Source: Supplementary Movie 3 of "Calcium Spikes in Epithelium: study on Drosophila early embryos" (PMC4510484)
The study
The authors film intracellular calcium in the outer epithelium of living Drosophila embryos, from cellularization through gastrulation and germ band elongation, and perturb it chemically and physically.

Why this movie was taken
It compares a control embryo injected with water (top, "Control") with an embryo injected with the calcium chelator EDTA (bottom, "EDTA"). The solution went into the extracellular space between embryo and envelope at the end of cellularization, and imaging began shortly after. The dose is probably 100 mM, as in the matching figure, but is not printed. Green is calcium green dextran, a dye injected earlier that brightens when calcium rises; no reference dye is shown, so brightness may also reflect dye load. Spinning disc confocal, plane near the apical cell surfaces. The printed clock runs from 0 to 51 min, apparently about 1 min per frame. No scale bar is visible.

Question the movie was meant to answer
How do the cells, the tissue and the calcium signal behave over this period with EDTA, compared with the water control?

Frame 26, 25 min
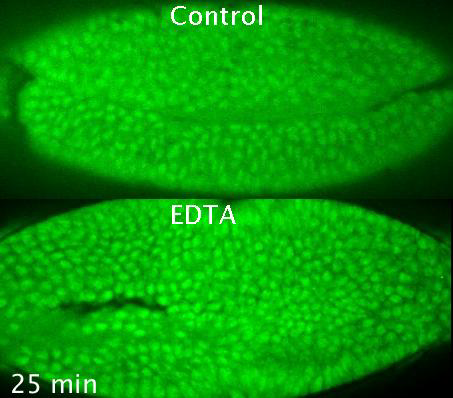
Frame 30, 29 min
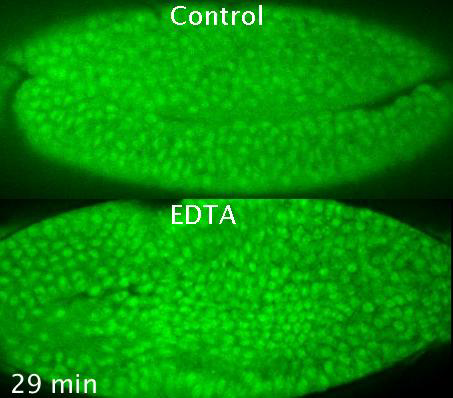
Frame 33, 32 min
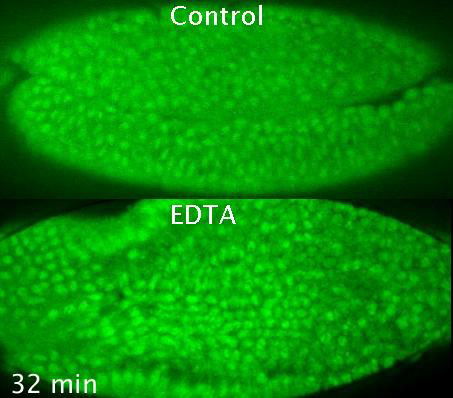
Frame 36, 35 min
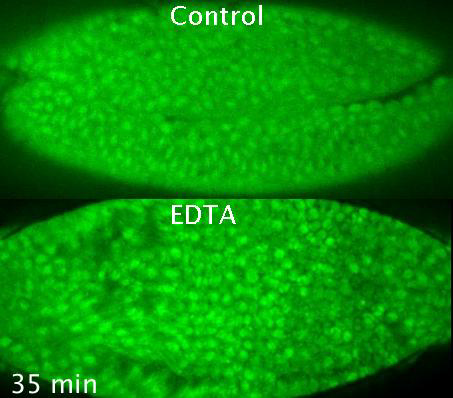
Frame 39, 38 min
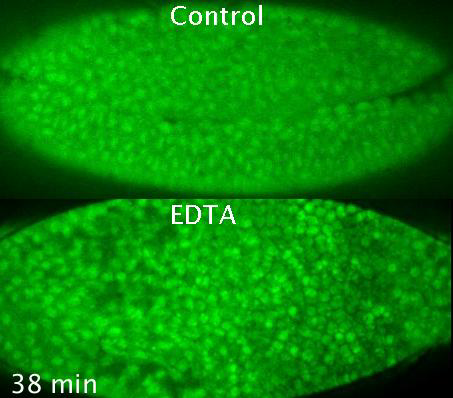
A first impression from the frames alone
A deep inward buckle lifts the sheet off the envelope, travels poleward faster than the cells, and vanishes. Frames show an indentation beginning at about 28 min, deepest at 32-33 min, moving toward the slit-side pole and nearly flat against the envelope by 35 min. Earlier notes put its speed at one to two cell diameters per minute, well above cell drift. The control has no equivalent. Fixed-cell folds such as the cephalic or ventral furrow do not migrate this way. Inference: (a) a contraction wave; (b) a passive crease in a sheet compressed after elongation stalled; (c) a peeling front, where the sheet loses and regains contact with the envelope as fluid is displaced. Option (c) is less obvious: in other work the blastoderm attaches to the vitelline envelope through integrins, which need divalent cations, so EDTA could release that attachment as well as E-cadherin.

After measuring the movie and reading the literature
Travelling dent in chelator-treated fly embryo, already reported
In one fly embryo treated with a calcium-binding chemical, a dent sweeps along one side faster than most nearby cells move and a matching dark band sweeps the other side; the authors already mark both with arrows and describe abnormal contractions spreading along the embryo.

What could not be tested comes first. No other movie of this paper contains a chelator, so everything below is one event in one embryo. The film has no membrane, myosin or envelope marker, so its cause is untested.

The dent is real. In the EDTA embryo the upper outline sinks by up to 17 px, and the low point moves from x=171 to x=63 between frames 29 and 35, then flattens. Three thresholds agree. It moves about 1.3 cell spacings per minute. It begins earlier than noted: a shallow line is already present at x about 330 in frame 19.

'Faster than the cells' holds only in part. With the gap masked, 58 of 60 windows 32-40 px below the outline move at less than half the dent's speed, but only 36 of 53 windows nearer the rim do. Some rim texture moves with the dent, and the cells in the bright crest cannot be resolved. The deformation passes the deeper cells; whether rim cells ride with it is open.

The other flank has a matching dark front. In a scan of overlapping bands, 7 upper and 4 lower of 24 EDTA bands carry a front toward the slit pole at 14-17 px/min, passing the same place within about two frames; none of 19 control bands does. The bottom-most band and the middle rows do not show it, and two middle bands, at the ventral slit, run the other way. The lower edge is cropped, so this is a brightness change rather than a measured dent. One ring-like front is therefore an inference. Disordered tissue seems to follow it, but a correlation test gave no clean boundary.

Contraction, a passive crease and peeling from the envelope all remain open. So does a midgut or pole plate travelling forward on the dorsal side: control tissue drifts right, so the slit side may be anterior, not posterior as first assumed.

The source paper has already recorded this. Fig. 4A at 31 min has one arrow on this dent and one on the opposite flank's dark band, and the text says 'abnormal contractions spread along the embryo' before rounding and collapse. Fig. 8 and the supplement add nothing on EDTA. Travelling furrows and passive buckles are known in fly embryos in other settings.

What is left as new is modest: speed, earlier onset and matched timing, in one embryo. The original 20 s recording, or a repeat with a membrane marker, could show whether the rim cells are carried.

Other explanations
Passive crease from compression (about 20%). For: sheets buckle when a mechanical sink is lost (PMC12527943). Against: that buckling arises at the head-trunk boundary and is not described as sweeping the trunk. Untested here.
Peeling front, sheet losing and regaining contact with the envelope (about 20%). For: a gap opens and closes; chelation could weaken divalent-dependent adhesion (established knowledge). Against: no adhesion or fluid data exist in this film.
Posterior midgut or pole plate moving forward on the dorsal side (about 15%, raised after the check). For: control tissue drifts to the right, so if both panels share orientation the slit side is anterior and the front runs posterior to anterior, as the midgut does; the right-hand notch leaves at about 18 min as the line appears; some rim texture moves with the dent. Against: 58 of 60 deeper windows are not carried; both flanks show a front.
Two unrelated events on the two flanks (about 10%). Against: same time and speed within about 1-2 frames.
Focus drift or rotation (<3%): change is local and ordered. Crop or label (<1%): the dent moves past the fixed label at three thresholds.
Percentages for causes overlap with the 80% for a propagating deformation, since most rivals are causes of one.

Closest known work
PMC4510484 (opened): nearest; same film, same event, arrowed and described as spreading. Left as new: speed, earlier start, timing match of the flanks, slower deeper cells, all in one embryo.
PMC9187723 (opened, passages): the normal ventral furrow as an embryo-scale buckle that propagates while myosin does not. Same: a fold can travel without a contraction wave. Differs: ventral, normal, along one line, no chelator.
PMC12527943 (opened, passages): passive head-trunk buckling without the cephalic furrow. Differs: not described as sweeping.
PMC6509404 (opened, passages): perivitelline spacing and tissue-envelope friction; background only.
The midgut-wave and scab attachment papers were recalled, searched by title and not found: leads only.

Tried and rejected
Frame-to-frame correlation as a cohesion measure: no clean front. Darkest-pixel tracking of the lower edge (rows 384-396): noisy and stepwise. Single-band steepest-fall times: strongly ordered in only 2 of 10 bands, so replaced by a band scan with a null. Unmasked patch matching near the rim can lock on to the dent's edge and gave fast motion, so repeated with the gap masked; this reduced but did not remove fast near-rim windows. Front in the middle rows: not found. Movie 5 as a normal moving dip: its large dip is stationary. PMC7616085, tried from memory, was a different paper.

